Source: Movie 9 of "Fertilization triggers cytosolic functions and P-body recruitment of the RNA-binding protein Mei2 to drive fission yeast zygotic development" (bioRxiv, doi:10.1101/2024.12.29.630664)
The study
The authors use live imaging and genetics in Schizosaccharomyces pombe to ask where in the cell Mei2, a central regulator of zygotic development, is found and acts. When starved of nitrogen, haploid cells become gametes, pair and fuse into zygotes, which normally go through meiosis and form spores.

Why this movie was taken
It compares Mei2 in strains that stop at different stages. Four columns, each a different strain: wild type (WT); fus1Δ, whose gametes pair but cannot fuse; cycΔ5, lacking five non-essential cyclins, whose zygotes arrest in G1; mei4Δ, whose zygotes arrest in G2. Top row: brightfield. Bottom row: endogenous Mei2 tagged with sfGFP (green). There is no separate nuclear or fusion marker. Playback pauses at times, and marked regions are shown enlarged and re-contrasted in insets. The printed clock (hr:min) runs from 00:00 to 13:20; the frame interval is not stated. Scale bars 2 µm.

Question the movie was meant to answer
How is Mei2 distributed within cells over time, and does this differ between stages of the sexual lifecycle or between strains?

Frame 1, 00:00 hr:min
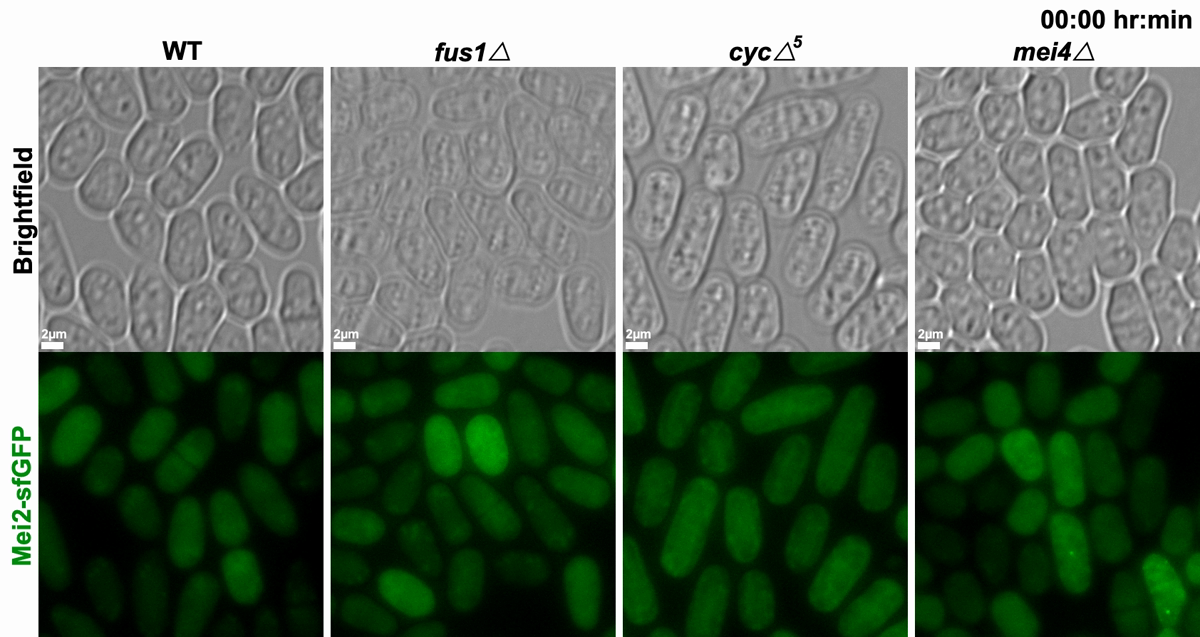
These are fission yeast responding to nitrogen starvation, which stops proliferation and turns haploid cells into gametes that pair, fuse and normally enter meiosis. From other work, starvation activates the transcription factor Ste11, which induces mei2, while the kinase Pat1 holds Mei2 in check. After fusion, factors from the two mating types together induce Mei3, which inhibits Pat1 and frees Mei2 to drive meiosis, partly from a nuclear dot formed with meiRNA. The strains divide this path into steps: fus1Δ stops before the partners' cytoplasms mix, cycΔ5 stops zygotes in G1, and mei4Δ stops them in G2, so a change in Mei2 can be assigned to a stage.

At the start, the cells are mostly separate, short rods with no obvious zygotes. A few, including wild-type cells, still carry a septum, so some are finishing their last divisions. Mei2-sfGFP is already detectable and mostly diffuse through the cell, with no consistent nuclear enrichment. Its level varies widely between neighbours, as in two bright adjacent fus1Δ cells, probably because cells enter the starvation programme at different times. A few brighter mei4Δ cells contain small puncta, whose identity cannot be told without a nuclear marker. The cycΔ5 cells tend to be longer, probably reflecting slower cell-cycle progression without these cyclins.

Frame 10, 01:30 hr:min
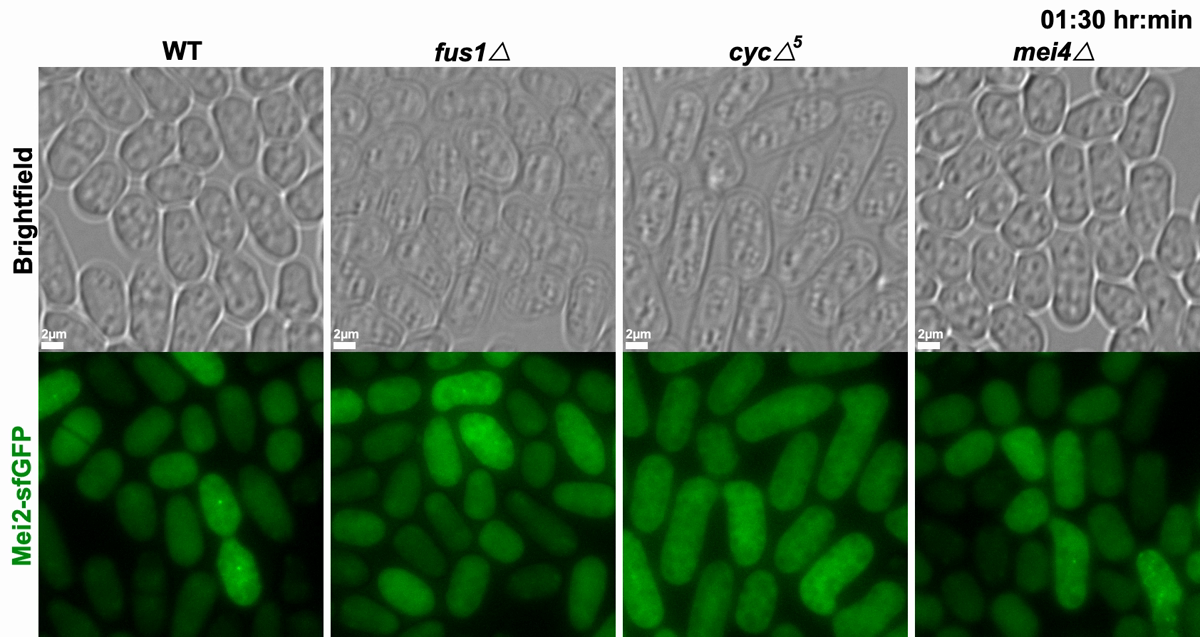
Starved cells are now moving from arrest into mating, and Mei2 rises most in some of the cells engaging partners. Two neighbouring wild-type cells approach tip to tip and brighten, and each gains one sharp Mei2 dot, the first by about 01:00 and its partner by 01:10. A dark gap still separates the two cells and their Mei2 levels still differ, so the dot forms in unfused gametes. It is probably the nuclear dot: a companion recording of the same study, with a nuclear marker, shows such dots in gametes, although nothing marks the nucleus here. In cycΔ5, one long cell bends its end toward a neighbour, and two others bring their tips together, one brighter than its partner. A mei4Δ cell also extends toward its neighbour. This is probably pheromone-directed growth, with pheromone signalling reinforcing Ste11 and so mei2 expression.

A fus1Δ cell also becomes brighter and mottled, with a faint spot by 01:20 to 01:30. Because this strain cannot fuse, neither higher Mei2 nor an uneven distribution requires mixing of partner cytoplasms. No clear fusion is visible yet. Entry remains asynchronous: a septated wild-type cell has split into two daughters, and another now shows a septum.

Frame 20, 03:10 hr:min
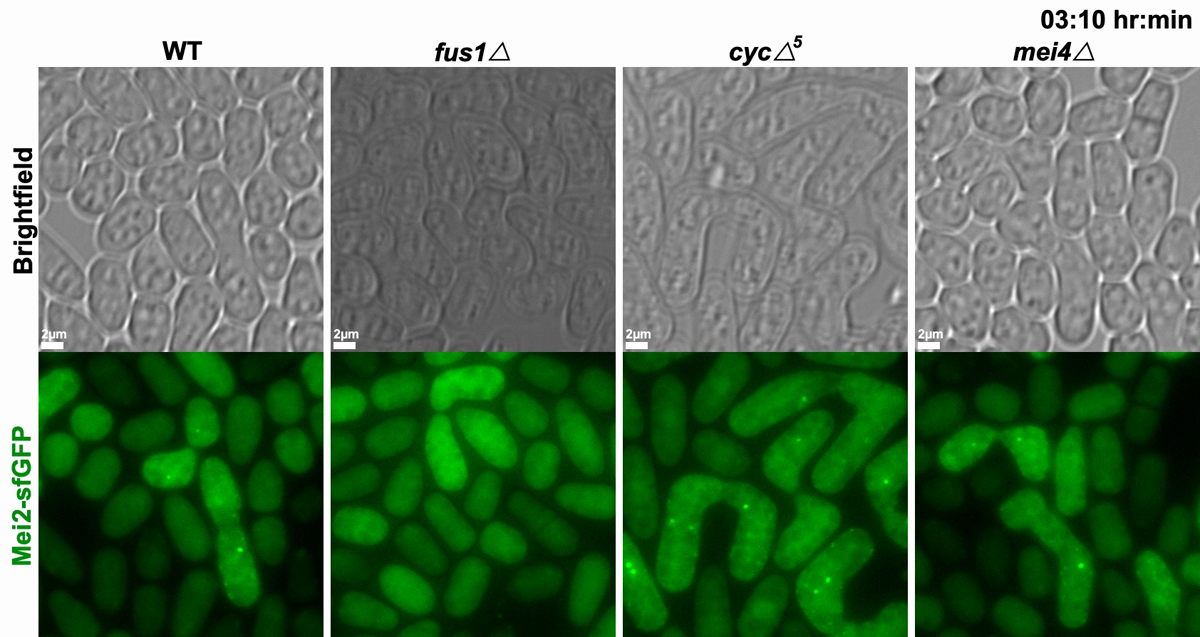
Pairs in the three fusion-competent strains are now joining into zygotes, and the Mei2 dots that gametes already carried move with them. In the wild-type pair, Mei2 evens out between partners by about 01:50. The two dots then approach the junction from either side by 02:10 to 02:20, and one dominates by 02:50, as expected if two nuclei meet after fusion. In the U-shaped cycΔ5 pair, each arm has a dot at 02:10, before the brighter and dimmer halves even out at about 02:20 to 02:30. A second wild-type pair also carries a dot on each side while its Mei2 levels still differ at 03:10. One mei4Δ pair is joined through a broad neck and another is in contact.

In fus1Δ, the bent bright cell and its neighbour press together but keep a boundary. Mei2 stays high and mostly diffuse, yet a small dot comes and goes in the bent cell and sometimes in its partner (both at 01:50 and 02:30). The dot therefore does not need fusion, though it stands out less here than in zygotes.

What fusion seems to add is number: the cycΔ5 panel goes from no clear foci at 01:30 to well over ten by 02:30, many of them small and scattered, while fus1Δ cells gain very few. The extra puncta are probably cytoplasmic granules. Because they form in cycΔ5 and mei4Δ, they probably need neither exit from G1 nor Mei4.

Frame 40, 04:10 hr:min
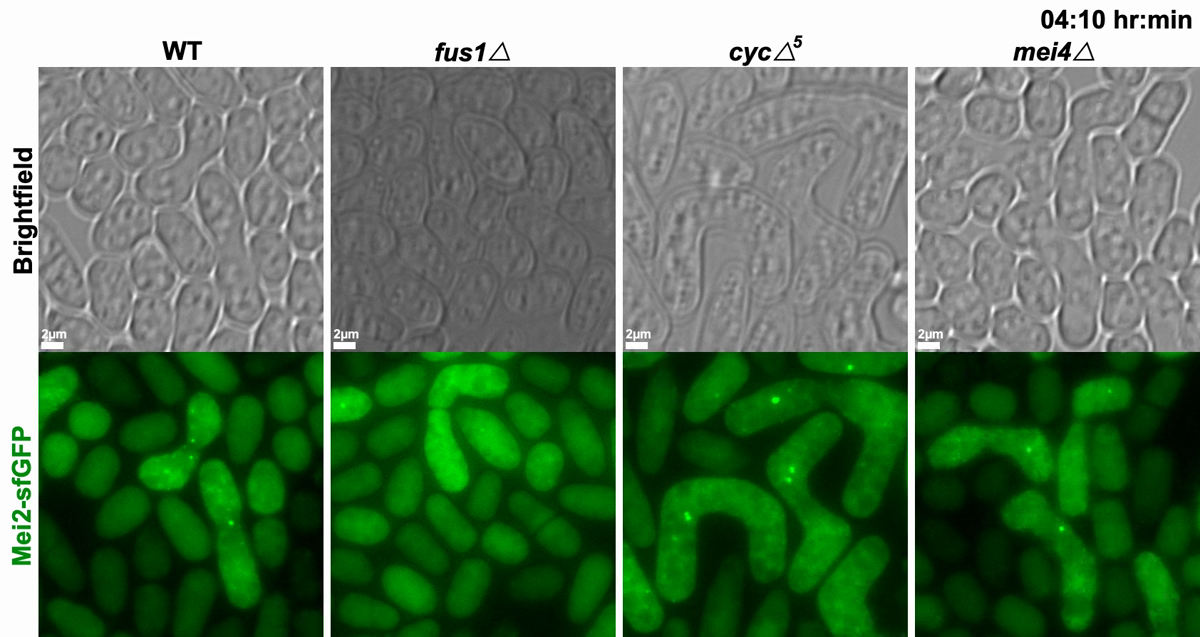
Mei2 in new zygotes now appears to occupy two kinds of assembly: one or two dominant dots and much fainter puncta. In one cycΔ5 pair, the halves join and each carries a bright dot until 03:50; by 04:10, two dots lie close together in one half. The U-shaped zygote likewise goes from foci in both arms to a close doublet in one. This would fit one nuclear dot per partner, brought together as the nuclei meet, but focus drift or turnover could mimic it. The older wild-type and mei4Δ zygotes now have a dot near the neck or bend, although a moving dot would also pass there. A second wild-type pair has fused: Mei2 evens out between its halves by about 03:30, and at 04:10 two dots lie close to its neck.

The enlarged wild-type, cycΔ5 and mei4Δ regions reveal weak puncta away from the main dots. They are probably cytoplasmic RNA–protein granules: in a companion recording of the same study, small Mei2 foci in zygotes coincide with the P-body proteins Edc3 and Dcp2.

The fus1Δ partners remain separated, with high, mostly diffuse Mei2. The bent cell shows a faint dot until about 03:50 and none by 04:10, and a neighbour has small specks. The scattered puncta, rather than the dot itself, are what track fusion, and they do not require progression beyond G1.

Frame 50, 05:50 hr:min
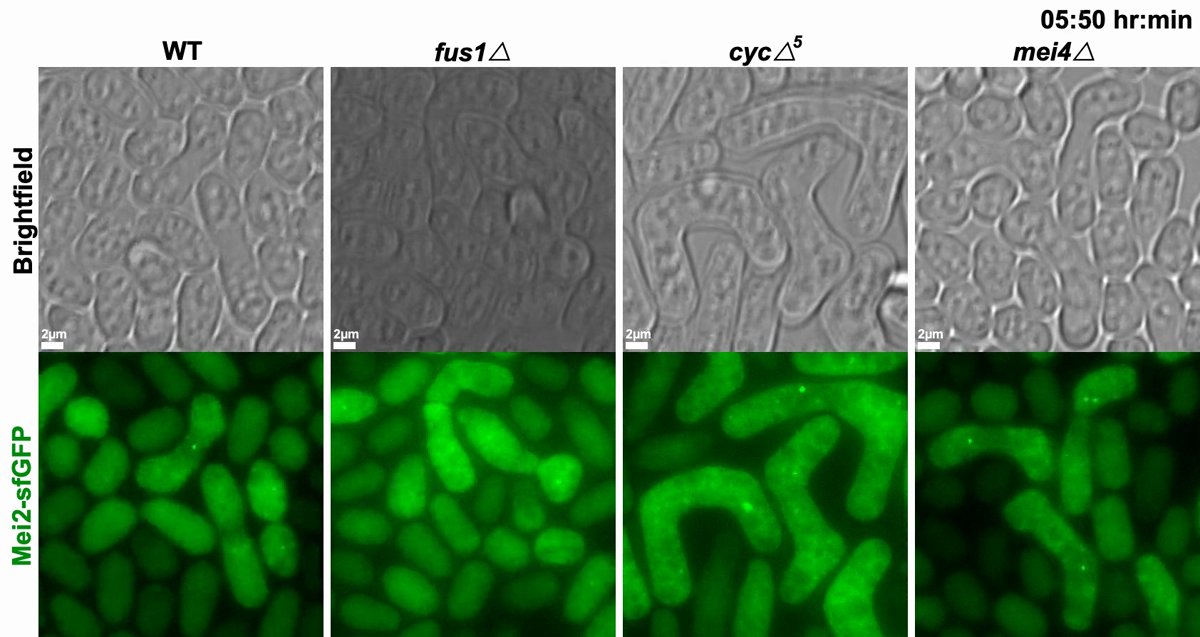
The fused zygotes now appear to be swinging their nuclei, carrying the dominant Mei2 dot with them. In the U-shaped cycΔ5 zygote the dot is in the opposite arm 10 minutes later, then at the bend and again in each arm, once as a doublet; dots in neighbouring cycΔ5 zygotes also shift back and forth. This resembles dynein-driven horsetail movement, known from meiotic prophase, and makes a nuclear dot more likely. If so, G1 arrest does not block the motion, but sampling is too sparse to follow its path, focus drift or reassembly could contribute, and some cycΔ5 zygotes are known to escape the arrest (PMC7815208).

A third mei4Δ pair shows nuclear congression most clearly. Its halves even out in Mei2 by about 04:20, one dot lies on each side of the neck from 04:50 to 05:20, and the two then form a close doublet that crosses together from one half to the other by 05:50. Joint movement suggests both dots now sit in one nucleus, probably the two meiRNA (sme2) loci before they pair. The older mei4Δ dot shuttles between bend and arms.

The oldest wild-type zygote loses its dominant dot after about 05:10 but keeps its diffuse Mei2, whereas the next zygote keeps a sharp dot. Another adjacent wild-type pair brightens, and its dimmer, not yet equalised partner gains puncta.

In fus1Δ, a second cell sends a projection to a bright partner. Mei2 stays mostly diffuse, without a prominent dot.

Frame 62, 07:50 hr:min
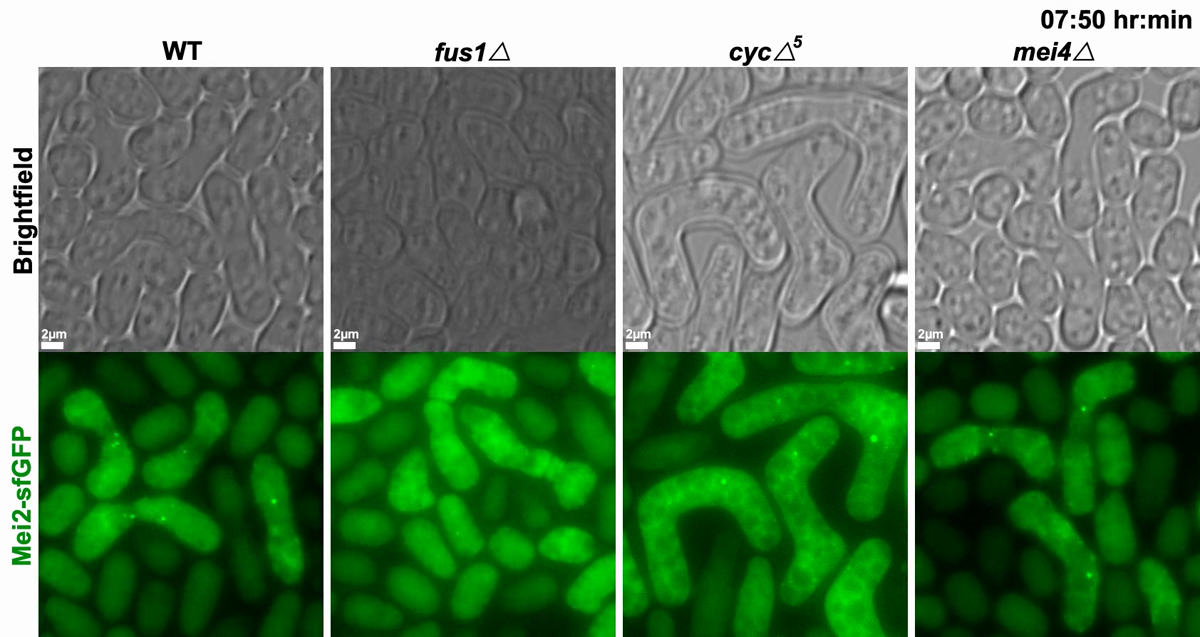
Wild-type cells now show the zygotic sequence most clearly. In three newer pairs, each partner gains a bright Mei2 dot. In the left-hand pair the dots are there at 06:20 while one half is still brighter than the other, and in the right-hand pair the dimmer partner already had puncta before the two evened out at about 06:50, so the dots precede mixing. In the lower pair, the dots shift from the two cell bodies to either side of the neck within about an hour. In the right-hand pair, they flank the neck at 07:00 and give way to one dominant dot by 07:20. This strongly supports nuclear dots brought together by nuclear congression and probably karyogamy.

The oldest, long wild-type zygote instead loses about half of its Mei2 between 07:10 and 07:50, while its neighbours stay bright, so bleaching is unlikely. Its dot had disappeared about two hours earlier. Mei2 is probably being cleared as meiosis advances. The mei4Δ zygotes retain Mei2, and the doublet in the third pair becomes mostly a single moving dot by 06:20, so clearance may require progress beyond the G2 arrest. The cycΔ5 panel is frozen from 06:00 and cannot be used.

In fus1Δ, the projection broadens against its partner. The projecting cell shows a faint single dot at about 06:20 to 07:00, but nothing as prominent as in zygotes.

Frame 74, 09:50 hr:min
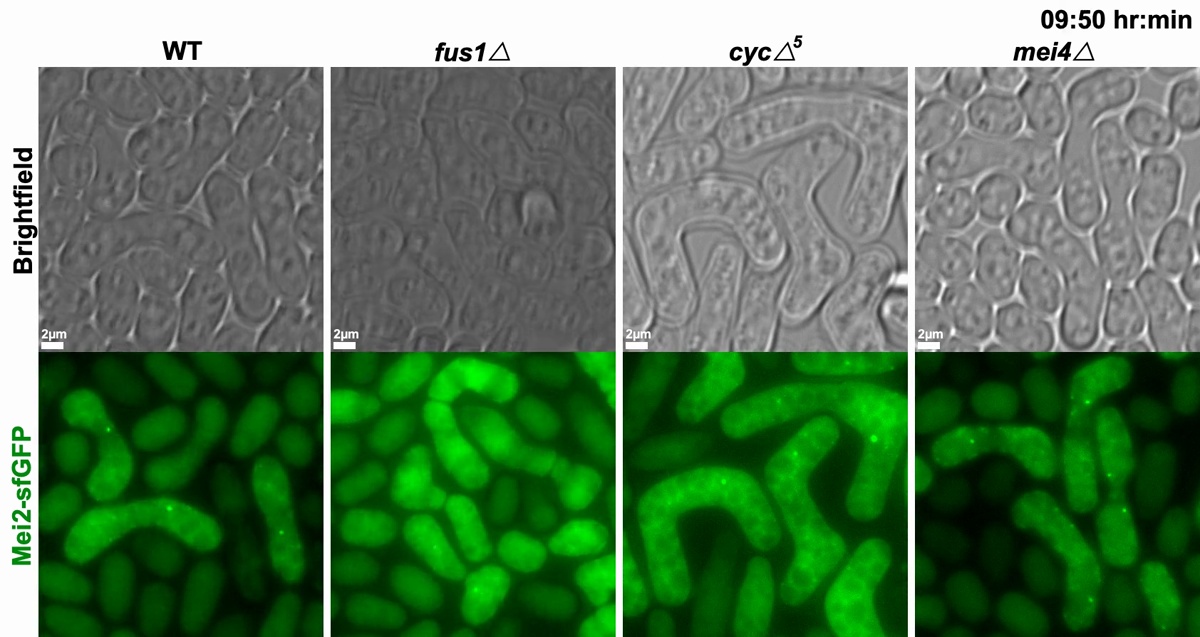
Wild-type zygotes are completing nuclear union and then diverging as meiosis proceeds. In the lower zygote, the two dots beside the neck are replaced within about 20 minutes by one bright central dot. It later appears on either side of the bend. This is what karyogamy followed by nuclear movement should look like, although one dot could also have dissolved. The upper-middle zygote loses its last dot at about 08:00, keeps its diffuse Mei2 for well over an hour, and only begins to dim at about 09:50, while its neighbours stay bright. The oldest zygote, now dim, shows rounded outlines in brightfield from about 08:50, probably forming spores. Together they strengthen the argument for stage-linked clearance.

In mei4Δ, two vertically stacked cells that were separate earlier brighten, narrow into a shared neck and gain a dot each side of it by 09:20, so late fusion is probably under way. Until then the older mei4Δ zygotes keep Mei2 and moving dots. In other work nuclear movements in cells without Mei4 persist for more than 8 hours (PMC4359684). The mei4Δ panel then freezes, as the cycΔ5 panel did at 06:00.

More fus1Δ cells push projections against partners and Mei2 stays high, but boundaries persist. Some show a faint single dot, as at 09:00 to 09:10, but none gains the scattered foci of a zygote. Even prolonged pairing therefore does not replace fusion.

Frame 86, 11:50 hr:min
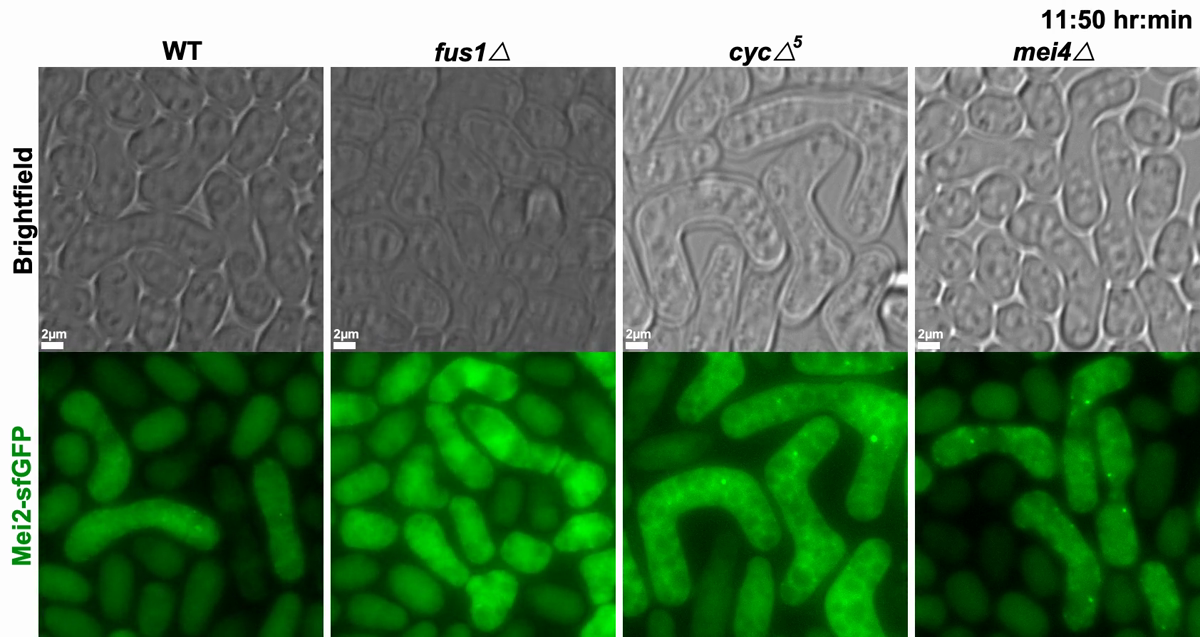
Wild-type zygotes are now dismantling the dominant Mei2 dot while much of their diffuse Mei2 remains. In the long, arched zygote a single dot keeps shifting along the cell for more than an hour, consistent with horsetail movement, is still bright at 11:10 and is gone at 11:20; its two neighbours lose theirs by about 11:30 to 11:50. Faint puncta near the edge of the arched zygote are what is left at 11:50, so the weak, probably cytoplasmic foci can outlast the dot. The upper-middle zygote, whose dot vanished about two hours before its bulk Mei2 fell by half, is now nearly dark. Together these cells suggest two steps: dot disassembly, then loss of the bulk protein. From other work, the dot sequesters Mmi1 and so protects meiotic transcripts (PMC4077057), so its loss probably marks the end of prophase, but no nuclear marker confirms this.

In fus1Δ, the partners keep remodelling their projections, one of which shows band-like constrictions, yet a boundary persists. Mei2 stays high, with at most a faint single dot, as in one projecting cell at about 10:30.

The cycΔ5 and mei4Δ panels are held images, frozen since 06:00 and 09:20, so they add no evidence that Mei2 persists.

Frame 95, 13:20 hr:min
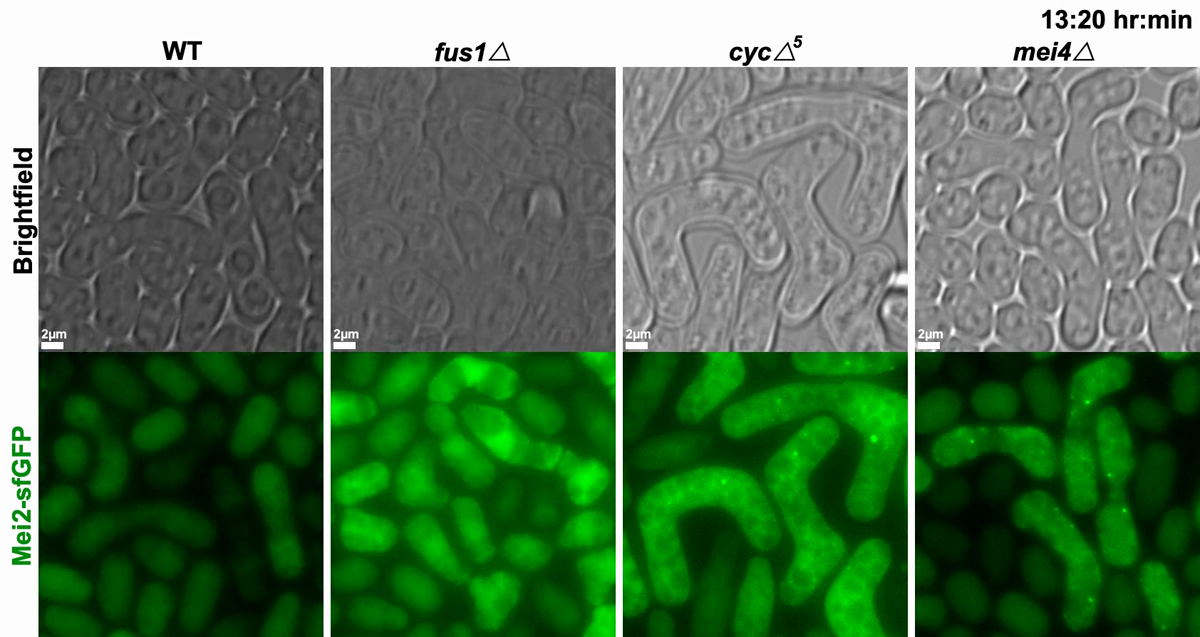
Wild-type zygotes are now clearing their bulk Mei2, which fits the two-step sequence of foci first and then diffuse protein. The arched zygote keeps weak puncta until about 12:20. They disappear by 12:40, about an hour and a half after its dominant dot went, and its diffuse Mei2 then halves between 12:50 and 13:20, to about the level of the unmated cells around it or below. The S-shaped zygote starts to fade a little later and less, and the right-hand one lags. The unmated neighbours hold their signal, arguing against bleaching. Regulated proteolysis is probable, but degradation is not shown directly.

Where Mei2 is already nearly absent, brightfield shows rounded bodies sharpening, probably forming spores. Clearance would then come late in meiosis, before spores mature.

The fus1Δ partners keep patchy Mei2 well above most unpaired cells and intact boundaries, with no dominant dot, as expected for gametes that never enter the zygotic programme. The longest-paired one has faded unevenly, one partner more than the other, as separate cytoplasms would allow. The cycΔ5 and mei4Δ panels remain held images, so they cannot test whether arrested zygotes retain Mei2 this late.

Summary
Nitrogen-starved cells stop proliferating, become gametes and raise Mei2, which stays mostly diffuse (00:00). From about 01:00, cells engaging partners brighten, probably because pheromone signalling reinforces mei2 expression, and wild-type partners each form one sharp Mei2 dot before their cytoplasms mix. From other work, Mei2 assembles with meiRNA in a nuclear dot, and fusion induces Mei3, which releases Mei2 from Pat1. As pairs join (from about 01:50), the dots flank the neck and then give way to one, or to a doublet that moves as a unit, as expected if nuclei meet and fuse (wild type 02:10 to 02:50 and 07:00 to 08:10; mei4Δ 04:50 to 05:50). Zygotes also gain many fainter scattered puncta, clear by 04:10. The dot then shifts along the zygote, resembling horsetail movement. Wild-type zygotes lose the dot and, about one and a half to two hours later, most diffuse Mei2 (three zygotes, clearance starting at about 07:10, 09:50 and 12:50), probably late in meiosis, as spores form. The fus1Δ gametes keep raised, mostly diffuse Mei2 with at most a faint, intermittent dot. The cycΔ5 and mei4Δ zygotes keep Mei2 and foci until 06:00 and 09:20, when their panels freeze.

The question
The movie answers this partly. Mei2 is mostly diffuse in unmated cells and fus1Δ pairs (00:00, 05:50, 13:20). A single dot, probably nuclear, already appears in unfused partners (wild type 01:10, cycΔ5 02:10, weakly in fus1Δ 01:50), so it does not depend on fusion. Fused wild-type, cycΔ5 and mei4Δ zygotes add numerous weaker puncta (03:10, 04:10), which fus1Δ pairs do not. These puncta therefore depend on fusion or its consequences, and probably need neither exit from G1 nor Mei4, although some cycΔ5 zygotes are known to escape the arrest (PMC7815208). Wild-type zygotes later lose the dot, then the puncta and bulk protein (11:20 to 13:20). Nothing here marks nuclei or granules; companion recordings of the same study support a nuclear dot and P-body-like puncta. The held panels prevent a late comparison of clearance in the arrested strains.

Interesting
1. Mei2 dots shift between the arms of cycΔ5 zygotes (04:10 to 05:50). Nuclear oscillation may not require S-phase entry. I am moderately unsure, since sampling is sparse, dots could reassemble, and the arrest is leaky. Test: fast imaging with nuclear-envelope, spindle-pole and replication markers, with and without dynein heavy chain (dhc1Δ).

2. Wild-type zygotes lose the dot one and a half to two hours before bulk Mei2 falls, so assembly and abundance may be controlled separately. I am fairly confident of the order and unsure of the mechanism. Test: add chromatin and spindle markers, then compare Mei2 loss when the proteasome is inhibited or anaphase is blocked.

3. Partners often differ in Mei2 before joining, in wild type, cycΔ5 and mei4Δ, and even out afterwards, which also dates mixing. Mating type might set Mei2 levels; P and M gametes are reported to contribute unequally to the zygote's meiotic cohesin Rec8 (PMC13342872). With few pairs, differences in entry time explain this equally well. Test: label P and M cells with different reporters and quantify many pairs, including fus1Δ pairs, where contents never mix.

